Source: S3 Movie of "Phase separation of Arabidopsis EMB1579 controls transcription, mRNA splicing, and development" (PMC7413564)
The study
The authors study EMB1579, a plant-specific nuclear protein of Arabidopsis thaliana. They ask how it is organised inside the nucleus and what it does in gene expression and plant development, using mutants, live imaging and purified protein.

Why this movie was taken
It is part of the basic description of how EMB1579 behaves in living cells. It shows one nucleus of an Arabidopsis root cell (the methods place this type of tracking in the root meristem). Green is EMB1579-TGFP, EMB1579 fused to tandem copies of enhanced GFP; the line described in the paper expresses it from the EMB1579 promoter in the emb1579 mutant. The bright spots are what the authors call EMB1579 bodies. Single panel, fluorescence microscopy, one frame every 4 s; the printed clock runs from 64 s to 156 s. White arrows were added by the authors to mark a place of interest. Scale bar 5 µm. Whether each frame is a single plane or a projection is not stated.

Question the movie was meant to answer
How do the EMB1579 bodies in a living nucleus behave over about a minute and a half, in position, shape, size and number?

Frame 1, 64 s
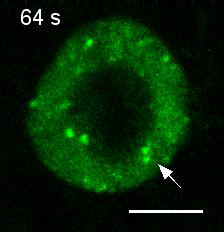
This root-cell nucleus holds EMB1579 in two pools: a dilute one spread through the nucleoplasm and a concentrated one in small bodies. EMB1579-TGFP fills a ring about 11 µm across around a dark centre roughly 5 µm wide, which is almost certainly the nucleolus, large as is typical of active meristem cells, and the protein is largely kept out of it. Because the fusion runs from its own promoter in the mutant, the pattern should approximate the normal distribution.

Several bodies of about half a micrometre stand out, some beside the nucleolus and others near the nuclear edge. Other nuclear bodies, such as speckles and Cajal bodies, have no membrane and exchange molecules with the nucleoplasm. If EMB1579 bodies are similar, weak multivalent contacts probably hold them together, and liquid-like ones could drift, fuse and round up, whereas solid aggregates should touch without merging. The movie tests this by following their position, shape and number.

At the arrow, two bodies lie against the nucleolar border, their centres about 0.6 µm apart, with signal bridging them. They may be touching, about to fuse, separating, or simply too close to resolve; one frame cannot give the direction.

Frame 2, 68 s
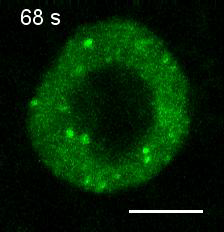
The EMB1579 bodies hold their places over these 4 s, and the pair against the nucleolar border has neither fused nor parted. Its centres are still about 0.6 µm apart and the signal between them is unchanged. The member nearer the nucleolus looks rounder, but a small shift in focus or noise could do that.

The other bright bodies move by about 0.2 µm or less. A free half-micrometre particle in water would wander several micrometres in this time, so something restrains them, probably the surrounding chromatin, a crowded nucleoplasm or attachment to chromatin or the nucleolar border. The fainter spots vary in brightness, which may be slight movement in depth rather than assembly or loss.

If the pair were low-viscosity droplets in open contact, they could have merged within seconds. Their persistence suggests that they are not truly touching, that they are viscous, or that chromatin lies between them. It does not yet show that they are solid.

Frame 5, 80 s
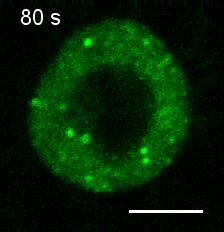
The two EMB1579 bodies against the nucleolar border jostle closer and then apart without merging. Their centres go from about 0.6 µm apart to roughly 0.5 µm at 72 s, and back to about 0.7 µm now, with a clearer dip in EMB1579-TGFP between two compact, round spots. The shifts are only slightly above the measurement error, so the clean gap is better evidence than the distances. The signal bridging them earlier was therefore probably blur or brief contact rather than a stable neck, although a thin connection could escape the resolution.

The neighbouring pair beside the nucleolus keeps its spacing of about 1.1 µm, and the bright body near the nuclear edge barely moves. The arrowed pair's motion is thus local, probably jiggling within a confining chromatin mesh, rather than rotation of the whole nucleus.

Fainter spots near the envelope dim while another brightens; movement through the focal plane remains as likely as assembly or dissolution.

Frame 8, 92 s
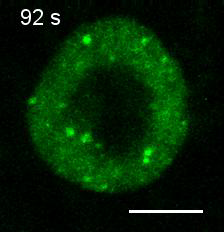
The two arrowed EMB1579 bodies at the nucleolar border keep jostling rather than closing steadily. They draw from about 0.7 to 0.6 µm apart at 84 s, stand clearly apart again at 88 s with the cleanest gap in EMB1579-TGFP so far, and are just under 0.6 µm apart now. The member nearer the nucleolus does most of the moving, about 0.3 µm, and swings past its partner so that the pair's axis tilts the other way. EMB1579-TGFP now fills more of the gap, but two peaks remain, so this is close approach or contact, not fusion. They came closer than this at 72 s and parted, so this too may be jostling within a chromatin pocket. Turning while staying close suggests that a shared pocket or weak adhesion keeps them together.

The neighbouring pair keeps its spacing of about 1.1 µm. Just beyond it, a faint small spot emerges at the nucleolar edge by 84 s, persists and sharpens. It could be a body assembling from the nucleoplasmic pool or one drifting into focus; budding from its neighbour is not seen.

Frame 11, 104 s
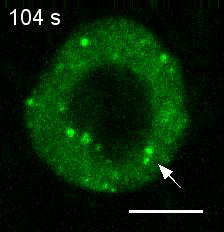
The two EMB1579 bodies at the nucleolar border separate again instead of fusing. They stay just under 0.6 µm apart with blurred signal between them from 92 through 100 s, then reach about 0.7 µm at 104 s as the bridge narrows. This further approach and retreat supports confined jostling: over 8 s at close range they did not coalesce. The narrow link still visible could be a thin neck or unresolved blur, so brief surface contact remains possible. The member farther from the nucleolus looks smaller and dimmer than its partner, most of all at 96 s, but it then partly recovers, so focus is as likely as transfer of protein.

The neighbouring pair keeps its spacing of a little over 1 µm, and the faint spot beyond it persists, dimly. At the nuclear periphery one body fades to a diffuse patch while its neighbour brightens, without visible merging. Another peripheral body shifts about 0.15 µm as the nuclear edge next to it bulges by about 0.1 µm, so local deformation of the nucleus may carry it.

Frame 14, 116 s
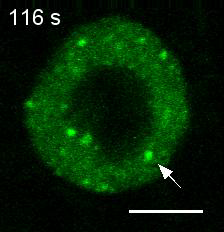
The two arrowed EMB1579 bodies at the nucleolar border now appear to fuse. Their centres close from about 0.7 µm to 0.6 µm by 108 s, EMB1579-TGFP forms one elongated mass, nearly twice as long as wide, at 112 s, and by 116 s a single compact, slightly oval body sits between the two former positions. It holds about as much EMB1579-TGFP signal as the two together did before, whereas loss of one partner, by dissolving or leaving focus, would have removed roughly half. Overlap in depth could still look similar until the body stays single.

If this is fusion, it suggests liquid-like material: surface tension would shorten the merged body while molecules rearrange inside it, here within about 8 s. The earlier failed approaches then probably reflect a barrier to contact, such as intervening chromatin, rather than solidity.

The neighbouring pair stays separate, about 1.1 µm apart, and its inner member begins to dim. The faint spot just beyond it is sharpest at 112 s and then weakens by 116 s, so small bodies there come and go, or cross the focal plane, within seconds.

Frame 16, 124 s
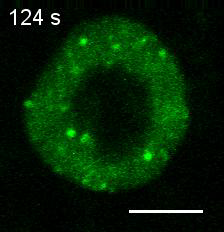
The fused EMB1579 body stays single and finishes rounding up. Slightly oval at 116 s, it is as round as its isolated neighbours by 120 s and remains compact and bright at 124 s, with no second peak reappearing and its signal still close to the sum of the two partners. The earlier approaches reversed within seconds, so this persistence strengthens the case for fusion over chance overlap in depth. Relaxation to a sphere is what surface tension does to a liquid-like condensate, here within roughly 10 s of contact. Two caveats apply: a body this close to the resolution limit tends to look round anyway, and merging two equal droplets widens the result by only about a quarter.

A faint, diffuse patch about 1 µm away, toward the nuclear edge, becomes clearer. It has no bridge to the fused body, and a small spot stood close to this place until 88 s, before the fusion, so it is probably a separate body returning to focus, not a partner splitting off.

In the nucleoplasm midway between nucleolus and nuclear edge, a new small body condenses or enters focus, a blur at 116 s and a distinct spot by 124 s. The neighbouring pair remains separate at about 1.0 to 1.1 µm.

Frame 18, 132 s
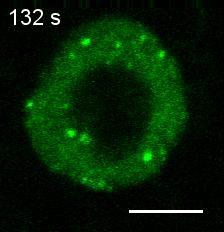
The fused EMB1579 body remains one compact, nearly round body at the nucleolar border through 132 s, about 16 s after the two signals became one. The earlier close approaches came apart again, so this lasting single state makes lasting fusion the better reading than chance overlap in depth. With rounding already complete, little further shape change is expected of a relaxed droplet.

The faint body about 1 µm away, toward the nuclear edge, tightens at 128 s and then turns dim and drawn out. It neither joins the fused body nor shows a bridge to it, so it gives no sign of fission. The nuclear edge beside it has drawn in by 0.2 to 0.3 µm since about 92 s, so local deformation may be moving it through focus.

The neighbouring pair keeps its spacing of about 1.0 µm, and the already dimmer member nearer the nucleolus looks broad and grainy beside its compact partner. It may be slipping out of focus or loosening. The new nucleoplasmic body persists as a compact spot, so it was not a one-frame flicker. A second small spot emerges between nucleolus and envelope at 128 s and sharpens by 132 s, while a diffuse patch nearer the nucleolus fades; both could be movement in depth.

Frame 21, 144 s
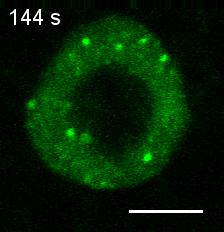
The fused EMB1579 body stays single, compact and nearly round at the nucleolar border, now about 28 s after the two signals became one, so the merger looks stable and the droplet relaxed. The faint body about 1 µm away, toward the nuclear edge, flickers and is no longer distinct at 144 s, while the fused body shows no matching change, so transfer between them is not supported.

In the neighbouring pair, spacing holds near 1.05 µm, but the inner member fades from a grainy spot to a broad, dim disc while its partner stays sharp and equally bright. A spot sinking out of focus would spread this way; loosening into the nucleoplasm would also lower its signal and remains possible.

On the opposite side of the nucleolus, the new nucleoplasmic body brightens further and two peripheral bodies brighten with it. One of these slides about 0.35 µm along the nuclear edge by 140 s and then stops, while other bodies nearby move 0.2 µm or less and the edge there does not measurably shift. It therefore moves partly on its own. Bodies brightening together on one side while one fades on the other would fit a slight tilt or change of depth of the nucleus, though local assembly and loss are not excluded.

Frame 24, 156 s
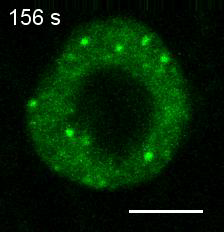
The fused EMB1579 body remains single, compact and nearly round to the end of the record, about 40 s after the two signals became one. It drifts only about 0.1 µm along the nucleolar border, so a relaxed droplet held by its surroundings fits well. The faint body toward the nuclear edge shows weakly again at 148 and 156 s, with no bridge or matching loss from the fused body, which favours a separate body hovering near focus over fission.

The inner member of the neighbouring pair shrinks from a broad disc to a dim, ragged patch with about half its early signal, while its partner stays sharp about 1.1 µm away. It may be sinking out of focus or dispersing; either way, it does not fuse. Across the nucleolus, the nucleoplasmic body that appeared by 124 s is now bright and has lasted over 30 s, so it is a lasting gain in this view, by assembly or by entry into focus.

Overall, most bright bodies persist and move little, while fainter ones flicker and one strengthens. One fusion with rounding supports liquid-like behaviour, with confinement probably keeping contacts rare, but shape alone cannot measure internal molecular exchange; photobleaching recovery could.

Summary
EMB1579 in this root-cell nucleus divides between a dilute nucleoplasmic pool and bright bodies about half a micrometre wide, and is largely kept out of the presumed nucleolus. The bodies probably form through weak multivalent contacts, as in other membraneless nuclear bodies, while chromatin likely confines them. Most bright bodies shift only a few tenths of a micrometre over the record.

Two bodies at the nucleolar border begin about 0.6 µm apart at 64 s. They approach to about 0.5 µm at 72 s, stand clearly apart at 80 and 88 s, draw to just under 0.6 µm at 92–100 s and part at 104 s. They then close by 108 s, form one elongated mass at 112 s and a slightly oval body at 116 s, which is nearly round by 120 s and stays single to 156 s. The single body carries nearly the summed signal of the two. This fits fusion and surface-tension rounding of liquid-like material. A neighbouring pair stays about 1.1 µm apart and never fuses, while its inner member dims from about 112 s to roughly half its early signal.

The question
The movie answers the question partly. In position, the bodies jiggle locally rather than roam. In shape, most bright ones stay compact, and one pair merges and rounds up: separate at 104 s, elongated at 112 s, slightly oval at 116 s, and single from then to 156 s. Number falls by one through that fusion; no fission is seen. Another body appears in the nucleoplasm by 124 s and lasts, so the visible count does not simply fall.

Size is poorly answered, because merging equal spheres adds only about a quarter to the diameter, near the resolution limit; the fused body is wider by about that much, but the difference is close to the error. Total number is also uncertain, since bodies may cross the focal plane. One fusion in one nucleus supports liquid-like behaviour but does not establish how common it is. Molecular exchange is not reported here; in the authors' photobleaching movie of another nucleus, a bleached body regains most of its signal within about 12 s. Cajal bodies in plants and animals can also fuse and divide (PMC9445803).

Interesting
First, the arrowed pair comes close repeatedly without fusing, then merges within about 8 s. Chromatin or a surface layer may delay contact; in simulations of nucleoli, the chromatin network raises a barrier to coalescence (PMC8613291). The sequence is fairly clear, the cause a guess. Viscous material is an alternative: in the authors' in vitro movie, far larger purified condensates merge over minutes and stay dented. Imaging labelled chromatin with EMB1579 in fast, high-resolution volumes, then loosening chromatin, would test it.

Second, the inner member of the neighbouring pair fades while its partner stays sharp, and a spot in the nucleoplasm away from the nucleolus, faint at 116 s, is distinct by 124 s and bright at 156 s. Bodies may dissolve and assemble within a minute. However, two peripheral bodies near the new spot also brighten late, so a slow tilt or depth shift of the nucleus could explain the pattern, and confidence is low. Volume imaging with summed intensity per body would decide.

Third, some bodies persist beside the nucleolus and others at the nuclear edge throughout. They may be tethered to particular chromatin or to the nuclear envelope. Confidence is moderate for restricted movement, low for tethering; one edge body slid about 0.35 µm within 8 s. Tracking bodies with labelled loci, nucleolar and envelope markers in many nuclei would test it.

